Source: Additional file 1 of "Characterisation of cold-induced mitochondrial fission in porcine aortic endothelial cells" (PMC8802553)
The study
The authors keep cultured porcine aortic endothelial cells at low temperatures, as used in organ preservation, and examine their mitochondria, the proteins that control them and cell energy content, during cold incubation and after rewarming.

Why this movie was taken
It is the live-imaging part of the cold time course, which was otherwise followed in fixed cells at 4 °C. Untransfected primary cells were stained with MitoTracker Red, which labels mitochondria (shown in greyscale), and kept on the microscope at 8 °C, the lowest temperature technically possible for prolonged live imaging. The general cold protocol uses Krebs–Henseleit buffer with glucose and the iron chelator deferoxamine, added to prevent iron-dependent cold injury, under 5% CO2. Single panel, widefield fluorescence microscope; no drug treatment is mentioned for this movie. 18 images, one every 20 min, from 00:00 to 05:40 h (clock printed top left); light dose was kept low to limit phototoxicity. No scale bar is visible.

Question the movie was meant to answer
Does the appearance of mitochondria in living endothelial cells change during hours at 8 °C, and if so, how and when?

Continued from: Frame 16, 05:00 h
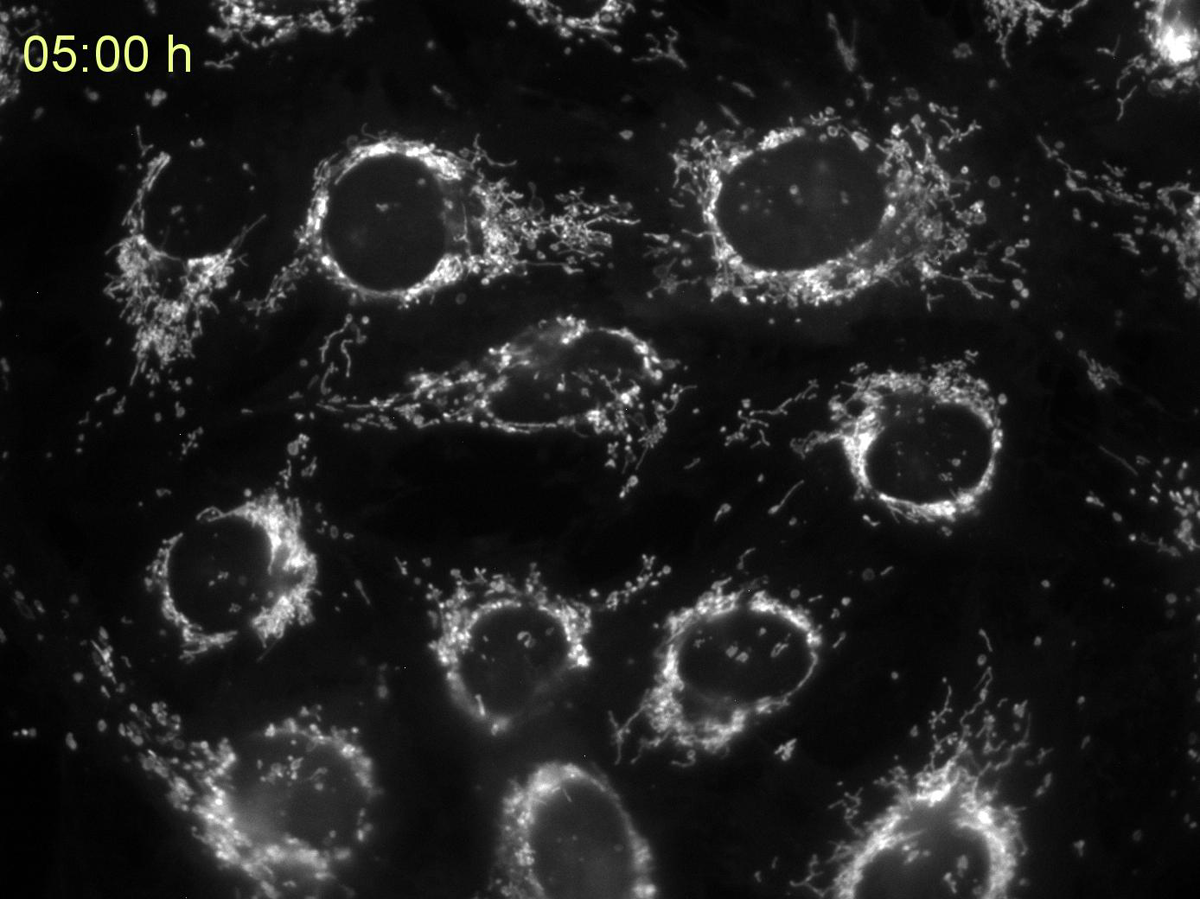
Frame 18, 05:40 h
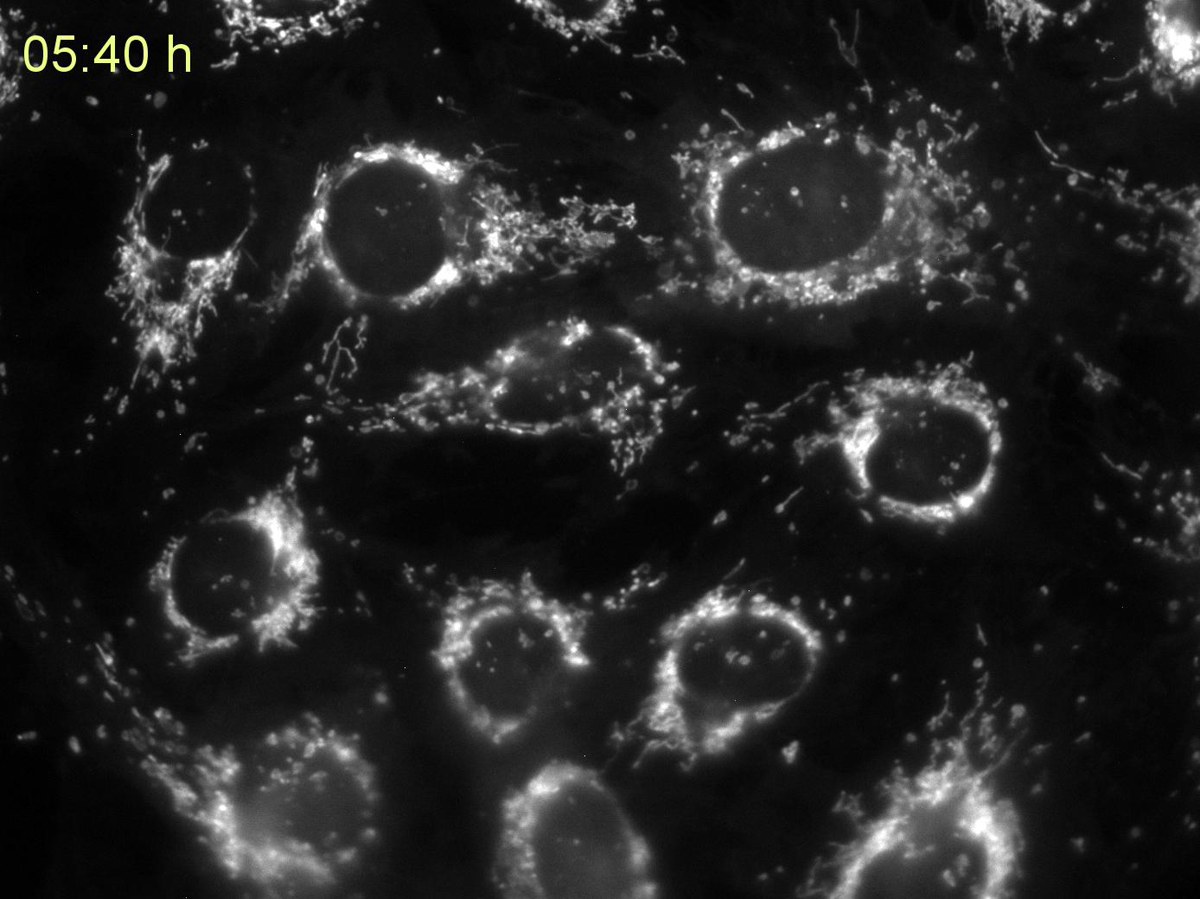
The mitochondria end the series as a mixed population: fragmentation holds or deepens in some regions, while connected tubules survive in others. In the elongated cell, the process does not regain its threads, and the winding tubules below its right end become a cluster of beads and dots by 05:40, though slight defocus may hide thin links. In the process above the left lower cell, the large sphere, still bright at 05:20, is only a faint ring at 05:40 while its neighbours stay bright. That single organelle has either lost its dye, as a depolarised or ruptured mitochondrion might, or left the focal plane.

Just beyond the elongated cell's process, a small branched thread stays connected, and the left neighbour's curls draw into a compact mesh. Thin threads at the edges of the far right cells also survive; they were visible earlier and are now sharper. Such persistence does not require new fusion.

Over 5 h 40 min, then, the mostly tubular network has gradually and unevenly become shorter, more curled, and in many places rounded or ring-shaped. Spread cells argue against overt injury. Without a warm imaged control, cold cannot be fully separated from light exposure, and reversibility remains untested here.

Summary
Endothelial mitochondria are shaped by the balance of fusion (mitofusins, OPA1) and Drp1-driven fission, and motors spread them along microtubules. Cooling slows all of these, but probably unequally. At 00:00 most cells hold long, often branched tubules around the nucleus and out into the thin cytoplasm, with a minority of rods, dots and rings. Isolated mitochondria shorten first, losing about a quarter of their mean length by 01:00, while connected threads mostly survive. By 02:00 many tubules are curled, and bulbs and small rings are commoner. By 02:40 a bulb-bearing chain in the left lower cell's process has broken into spheres and short pieces. From 03:20 to 04:00 the elongated cell's process becomes beaded and rounded, and the lowest left cell fills with rounded, hollow-looking mitochondria. At 05:40 short, curled and round forms coexist with surviving tubules. Too little rejoining, scission, and shortening with local swelling probably all contribute. Cells stay spread, so overt injury is not evident. Each image is scaled separately, so overall dye retention and membrane potential cannot be judged.

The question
Yes: mitochondrial appearance changes at 8 °C, gradually and unevenly, from mostly tubular towards shorter, curled, beaded and rounded or ring-like forms. Comparing 00:00 with 01:00 shows the early shortening of isolated mitochondria; 02:00 shows the first broad change in shape; 03:20 to 04:00 shows its spread to the elongated cell's process and the lowest left cell. Isolated mitochondria end at about half their starting mean length, though defocus after 05:00 exaggerates the last step. The movie answers whether and when clearly enough, but how only partly, because twenty-minute spacing does not resolve single fission or fusion events. There is no warm imaged control. In the companion movie, however, cells rewarmed after 48 h at 4 °C start with similarly short mitochondria, which nearly double in mean length over 85 minutes while also being imaged 18 times. That argues for temperature over light alone, and for substantial reversibility after cold, in other cells.

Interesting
1. Mitochondria become sparser beside the larger of the two large cells, mostly between 02:20 and 04:40, while the left side loses less. This could mean retraction through lost anchorage or persisting minus-end-directed transport. Fairly sure of the change, unsure of the cause. Test: image labelled microtubules with mitochondria, with stabilisation or dynein inhibition.

2. Rounded bodies rise from about 3% of isolated mitochondria at 00:00 to about 9% by 02:00, and to 13% at 05:00. In the left lower cell, a bulb on a thread at 01:20 becomes a lasting sphere by 02:40. They could be tubules closing on themselves, swollen organelles, or indented spheroids like those that form without fission after uncoupling (PMC5762872). Fairly sure they increase. Test: a reversible potential dye with fixed display scaling, Drp1 knockdown, and electron microscopy.

3. Some populations seem to lengthen or stay connected in the cold: the left lower cell's process at 01:00, the pieces left of the right-hand cell by 04:00, and the branched thread beyond the elongated cell at 05:40. Fusion may persist locally. Low confidence, because contact, stretching or refocusing looks similar. Test: photoactivatable matrix GFP to measure content mixing at 8 °C, with and without mitofusin or OPA1 knockdown, at low light.

